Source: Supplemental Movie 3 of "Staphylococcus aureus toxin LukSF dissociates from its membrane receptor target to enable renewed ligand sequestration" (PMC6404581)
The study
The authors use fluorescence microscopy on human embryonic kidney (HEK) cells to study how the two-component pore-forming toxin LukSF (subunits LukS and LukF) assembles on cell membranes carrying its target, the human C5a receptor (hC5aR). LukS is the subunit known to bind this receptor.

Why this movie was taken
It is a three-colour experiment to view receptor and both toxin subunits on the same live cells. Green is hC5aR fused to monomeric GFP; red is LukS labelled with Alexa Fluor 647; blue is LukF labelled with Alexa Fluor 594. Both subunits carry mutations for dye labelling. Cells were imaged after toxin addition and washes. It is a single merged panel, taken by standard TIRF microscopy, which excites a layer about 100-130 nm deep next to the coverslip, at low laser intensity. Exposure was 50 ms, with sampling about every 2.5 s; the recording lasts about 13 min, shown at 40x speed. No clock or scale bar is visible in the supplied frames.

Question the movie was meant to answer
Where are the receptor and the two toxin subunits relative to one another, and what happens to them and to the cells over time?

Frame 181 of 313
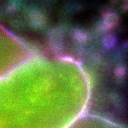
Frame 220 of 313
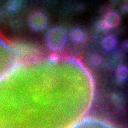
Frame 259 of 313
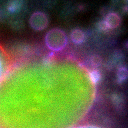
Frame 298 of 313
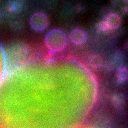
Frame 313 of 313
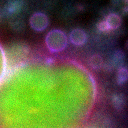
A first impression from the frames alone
A detached toxin-rimmed vesicle keeps enlarging after its visible tether is gone. This ring remains round and sharply rimmed, yet its outline grows gradually, by roughly a fifth to a quarter in diameter by eye between frames 223 and 313; its nearest large neighbour changes much less. The notes describe rounding but not growth. Osmotic swelling through inserted pores is an attractive idea because a small closed vesicle lacks a cell's reserves, but a stretched membrane cannot expand its area far, so excess membrane would be needed. Settling onto the glass, a changing optical section or an unseen membrane supply are alternatives.

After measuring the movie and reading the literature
A toxin-coated vesicle keeps widening after its tether snaps
In one vesicle made by a cell dying from a bacterial toxin, the outline kept widening by about a third for over three minutes after the visible thread to the cell snapped, while three neighbours stayed the same size; whether the toxin's pores cause this was not tested.

The decisive tests of cause, an osmoprotectant, non-assembling LukF and a z-stack, cannot be run on this movie. What follows is one vesicle, carefully measured.

A cell attacked by LukSF leaves thin membrane fibres on the glass that turn into round, toxin-rimmed vesicles. The first reader saw one keep growing. It did, and more than estimated. In the LukF channel, the only toxin channel refreshed every frame, its median diameter rises from 12.2±0.2 to 15.7±0.1 px between frames 226 and 308; the sparse LukS refreshes agree. Other edge definitions give 29-44%. Of seven vesicles measured, one widened clearly, one weakly and in one channel only, three stayed flat, one left its place and one was too faint to score. Two of the flat ones had enlarged or rounded earlier and then stopped.

The tether break was filmed: the thread snaps at frames 216-218 and is gone by 222. Widening began before the break and continued after it, slowing overall. That is one of one such events. No later link is visible, yet a neighbour with no obvious tether moved intact to the cell edge within about three frames, so true detachment is not shown.

Where does the membrane come from? A bilayer stretches only a few per cent (established knowledge), but the projected area grew about 1.7-fold. I repeated the brightness test with six apertures and three reference vesicles. From frame 226 to 308 total LukF changed by 0.79 to 1.07-fold, against about 1.7 expected if membrane were added at constant density; a simulated vesicle confirmed that the aperture loses no more than 4%. This favours slack membrane being inflated. Two things weaken it. LukS totals are noisy and rise by up to about 1.35-fold in some comparisons. And illumination that fades with height could hide membrane. An unseen tube feed and flattening onto the glass therefore keep real weight. Water entry is the likeliest drive; that it passes through leukocidin pores is untested.

Nothing in three other movies repeats growth after a break. Movie 2, with LukF, shows vesicles inflating in a fibre tuft; movie 1, without it, shows none; movie 7 has no vesicles.

The paper reports explosive vesicle release and still rings. Its three-channel supplement plot gives only colocalisation. The nearest opened work shows nystatin pores enlarging cell blebs by drawing on hidden membrane; toxin-free fibres also swell in hypotonic medium. What remains new is one leukocidin vesicle whose widening outlasts a filmed tether break.

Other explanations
1. Unseen nanotube or other membrane supply (0.2). For: neighbour brought to the cell with no obvious tether; lower edge advances towards the cell; red total rises in some choices. Against: no ridge after 221; blue total does not scale with area.

2. Settling or flattening at constant volume (0.15). For: one edge nearly fixed; surface-biased illumination; no 3D. Against: fitted interior falls 55 to 27 and total does not rise, whereas more membrane near the glass should brighten; neighbours do not widen.

3. Focus or section change (0.06). For: rim narrows 2.1 to 1.4 px. Against: blurring a constant 7 px shell leaves fitted radius at 6.0-6.3, not 4.8; neighbour rims stay stable.

4. Display scaling, bleaching, compression (0.03). Against: edge positions do not depend on overall brightness; 3 flat neighbours.

5. Cause other than toxin pores: hypotonic or photodamage swelling (cannot be excluded). Toxin-free fibres swell in hypotonic medium. This rivals the cause, not the growth.

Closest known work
NEAREST: PMC5082891 (passages opened). Nystatin pores on CHO cells: bleb radius rises 0.8 to 2.2 um in 10 min, explained by osmotic flow and stretching out "hidden membrane area". Same: pore-former, micron scale, minutes, membrane reserve. Differs: on the cell, not after a tether break; another pore-former.

PMC11900186 (passages opened): hypotonic medium makes micron bulges on retraction fibres in tens of seconds, gone after 3-5 min. Same: fibre swelling. Differs: no toxin, attached, transient.

PMC9950420 (passages opened): swellings on retraction fibres grow to several um and later detach as migrasomes. Differs: growth described on the fibre, tetraspanin-linked.

PMC6586354 (passages opened): ShlA pores cause cell blebs; sorbitol cuts blebbing 89% to 10%. Differs: whole cells.

PMC3931818: opening only, streptolysin O microvesicle shedding.

PMC6404581 (source, opened): vesicle release, not growth.

LEFT AS NEW: one measured leukocidin case in which widening continues past a filmed tether break.

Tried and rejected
- Green size fits: width hits its limit, centre wanders.
- Per-frame red fits: frozen for 20 frames, so only 5-6 independent values.
- Red photometry as proof of constant toxin: too noisy and partly contrary.
- First blue photometry baseline at frame 230: a peak value; replaced by 6 apertures, 3 references and a simulated control.
- Rim brightness by direction as a test of a consumed fold: inconclusive.
- Tether band-contrast number: swamped by background gradient; images and circle profile used.
- The right-hand vesicle's disappearance as a burst: rejected, it moves intact to the cell edge.
- sv2 size measurement: compression too coarse. sv7: no vesicles.

